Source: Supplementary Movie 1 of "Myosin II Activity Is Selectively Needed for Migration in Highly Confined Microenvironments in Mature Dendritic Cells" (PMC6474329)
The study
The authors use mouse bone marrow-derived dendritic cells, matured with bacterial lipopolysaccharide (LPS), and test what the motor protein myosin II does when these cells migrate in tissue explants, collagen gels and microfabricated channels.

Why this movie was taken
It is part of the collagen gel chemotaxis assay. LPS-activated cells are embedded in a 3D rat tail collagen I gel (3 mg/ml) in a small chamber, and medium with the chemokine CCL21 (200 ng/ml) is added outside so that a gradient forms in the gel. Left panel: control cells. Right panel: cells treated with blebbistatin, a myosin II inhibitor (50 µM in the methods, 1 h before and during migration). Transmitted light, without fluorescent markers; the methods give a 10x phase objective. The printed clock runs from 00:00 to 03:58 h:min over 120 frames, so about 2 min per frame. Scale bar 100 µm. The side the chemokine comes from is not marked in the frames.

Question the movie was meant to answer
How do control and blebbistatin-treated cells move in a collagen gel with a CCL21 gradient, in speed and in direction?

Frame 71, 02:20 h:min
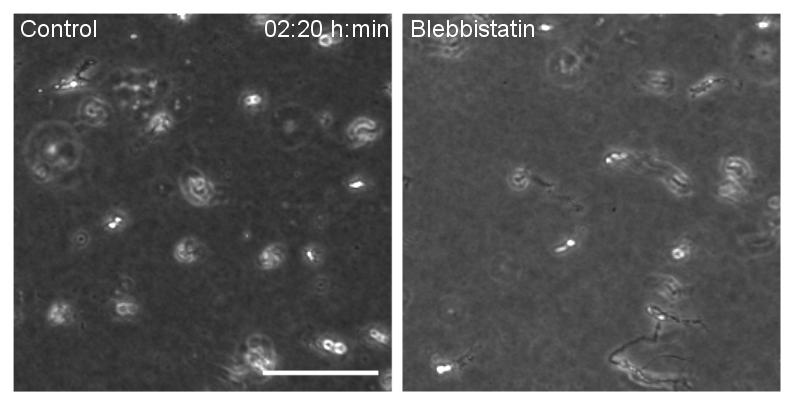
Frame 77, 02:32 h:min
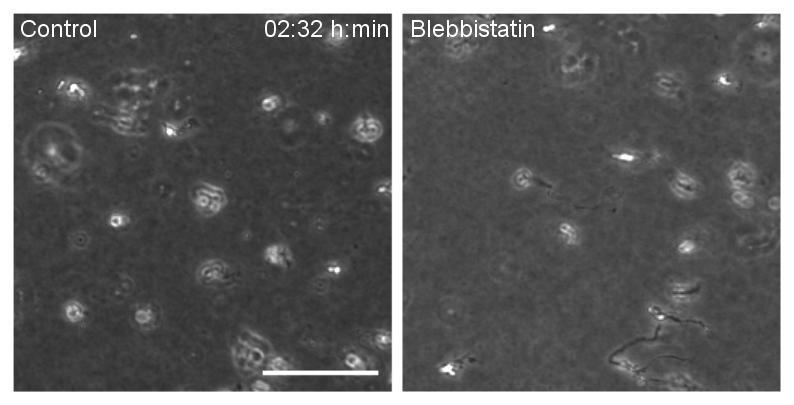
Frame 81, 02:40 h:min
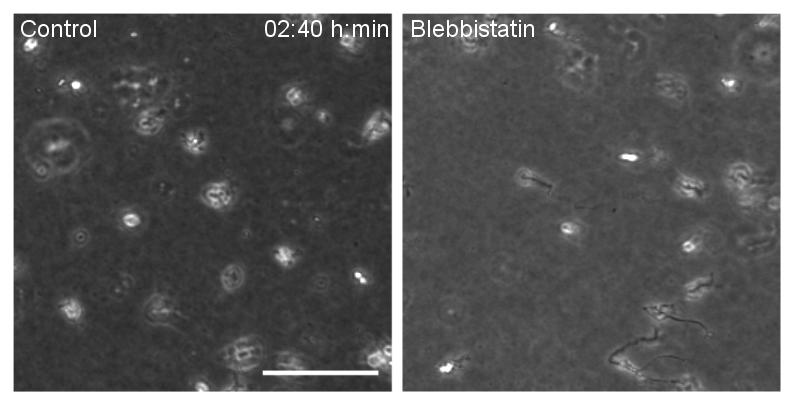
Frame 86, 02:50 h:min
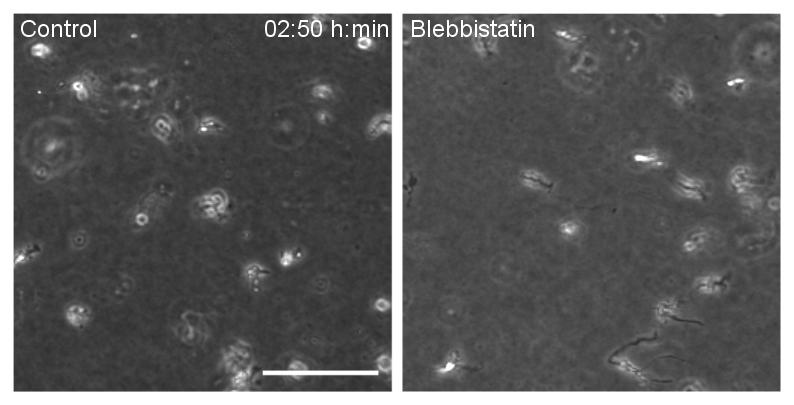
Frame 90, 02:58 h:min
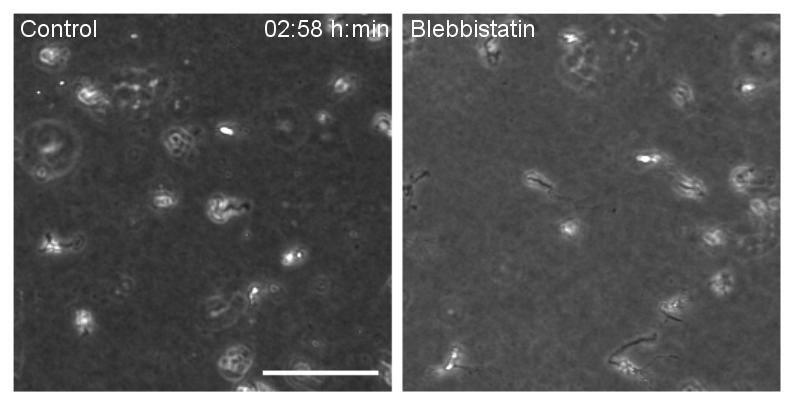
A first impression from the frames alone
A thin, faint distal process seems to mark in advance the path the inhibited body takes about 90 min later. Seen: at 02:20-02:26 a faint, beaded line appears well ahead of this body (about 75 µm by the notes). Its far part stays in nearly the same place while the body creeps along it, reaching its end by about 03:54-03:58. Inference: the process may be a committed path or anchored tether that keeps direction without contraction, not a probe that is rebuilt. The faint part could instead be another cell's trail or a collagen gap. If it is one cell, path choice and body transport are separated by over an hour, compared with minutes in controls.

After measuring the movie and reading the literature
Slow immune cell retraces its own early feeler
With its contractile motor blocked, one dendritic cell sent out a very thin arm in about 20 minutes and its body then crept along the same kinked line, reaching a given point about an hour and a half after the tip, but this was 1 of 11 such arms counted in the treated field and most of the others were not followed.

Two claims need separate answers. The observation holds for one cell. The idea of a committed path does not hold as a rule: of 11 processes counted by hand in the treated field, at most 4 were followed by the body and 7 were not, and only this one had a lag near 90 min.

A dendritic cell in dense collagen must push a front into a gap and then bring its bulky body through. Here these acts come far apart. Between frames 66 and 76 the tip of this cell's leading process grew along a kinked course at about 3-4 µm/min. The line it left kept its place within about one pixel for an hour, with contrast outside 20 offset boxes. The body crept at 0.4, later 0.8 µm/min, rounded the same kink, and passed that point about 94 min after the tip. So the line is not an old gap or, here, another cell's trail.

Several results limit this. Along the line, three of nine 5-µm bins were within the noise, and the far end overlaps texture present beforehand. The moving head went on and faded, so it may have detached and left a strand or channel. The body had not reached the end by the last frame, and the front sent out a new side process. Continuity, anchoring and guidance need a label or a cut and remain untested.

Two control cells did the same in about 8-18 min, also dropping side arms. Dark ridges lasting 20 min or more were commoner in the treated field (4.3-7.0% against 0.3-0.8% of runs), but this is one field each and slower cells alone would give much of it. Slowing is not quite the whole story for the focal cell, because its lead was also longer, 80 µm against 30-50 µm in three control processes. With one cell, I cannot say the drug caused it.

The source paper plots speed and direction for this assay, and its gel processing keeps only blobs. Its Figure 2G,H does show slower passage of treated cells through constrictions. The nearest opened paper, PMC7265309, describes winner and loser protrusions and far-reaching arms under ROCK inhibition. What is left as new is a single measured case of long-delayed, exact retracing in collagen. The other movie cannot test it.

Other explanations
1. No continuous process after frame 80: the head detached, leaving a strand or a collagen channel the body later used. For: the head moves off and fades; contrast has gaps. Against: beads appear on the line in frames 104-106 and it darkens before the body arrives. About 20%; not excluded.
2. Another cell's trail or an old gap. Against: no middle line before, and stepwise growth from this cell. Under 5% for the focal line. For the second cell's line (frames 12-36) it stands, since an out-of-focus cell was leaving that place.
3. Body merely moving the same way (chemokine direction). It does not explain the kink being followed within about 4 µm. About 10%.
4. Drift or fixed dirt. The black speck at (614,210) is fixed and lies beside the far end, so the last 5-10 µm is unsafe; the kinked middle is not affected. Under 2%.
5. The bright neighbour made the line. Its bulge rises in frames 69-73, but the growing tip comes from the upper cell. Under 5%.

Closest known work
Nearest, opened: PMC7265309 (Kopf et al. 2020; passages). Same: mature dendritic cells choose a winner protrusion that the body follows and retract losers; with ROCK inhibitor Y27632 alone, protrusions reach far into separate channels without a productive decision (Fig 3m); Lfc-deficient cells are elongated in collagen. Left as new: one measured case in collagen, under blebbistatin, of the body retracing a thin fixed process about 94 min after its tip. I did not find that in the passages read.
Opened: PMC12307229 (2025; passages). DOCK8-deficient dendritic cells are slow in collagen with several protrusions, and front fragments can migrate off (supports rival 1 as possible). Differs: not myosin inhibition.
Opened: source paper PMC6474329, Figure 2G,H: slower passage of treated cells through constrictions; imposed path, no thin process.
Not opened: PMC4796365 (perinuclear actin in constrictions), and Lämmermann et al. 2008 as summarised in PMC11970720: the front flows by actin, myosin II propels the nucleus through narrow gaps.

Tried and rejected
A furthest-front detector using a frame 21-58 background failed, as other cells contaminated the background, and its null was invalid; replaced by local activity and offset boxes. A fixed threshold missed the faint distal line, so the focal lag uses tracked tip and body. The near segment (x 550-566) was unusable because of the body halo. The path-wide null of a check was broader (SD 3.2) than the box null of a check and weakens continuity. Phase correlation failed at isolated frames where cells entered the crop. Video 2 cannot test path choice. The follow or abandon count was by hand and not blinded.

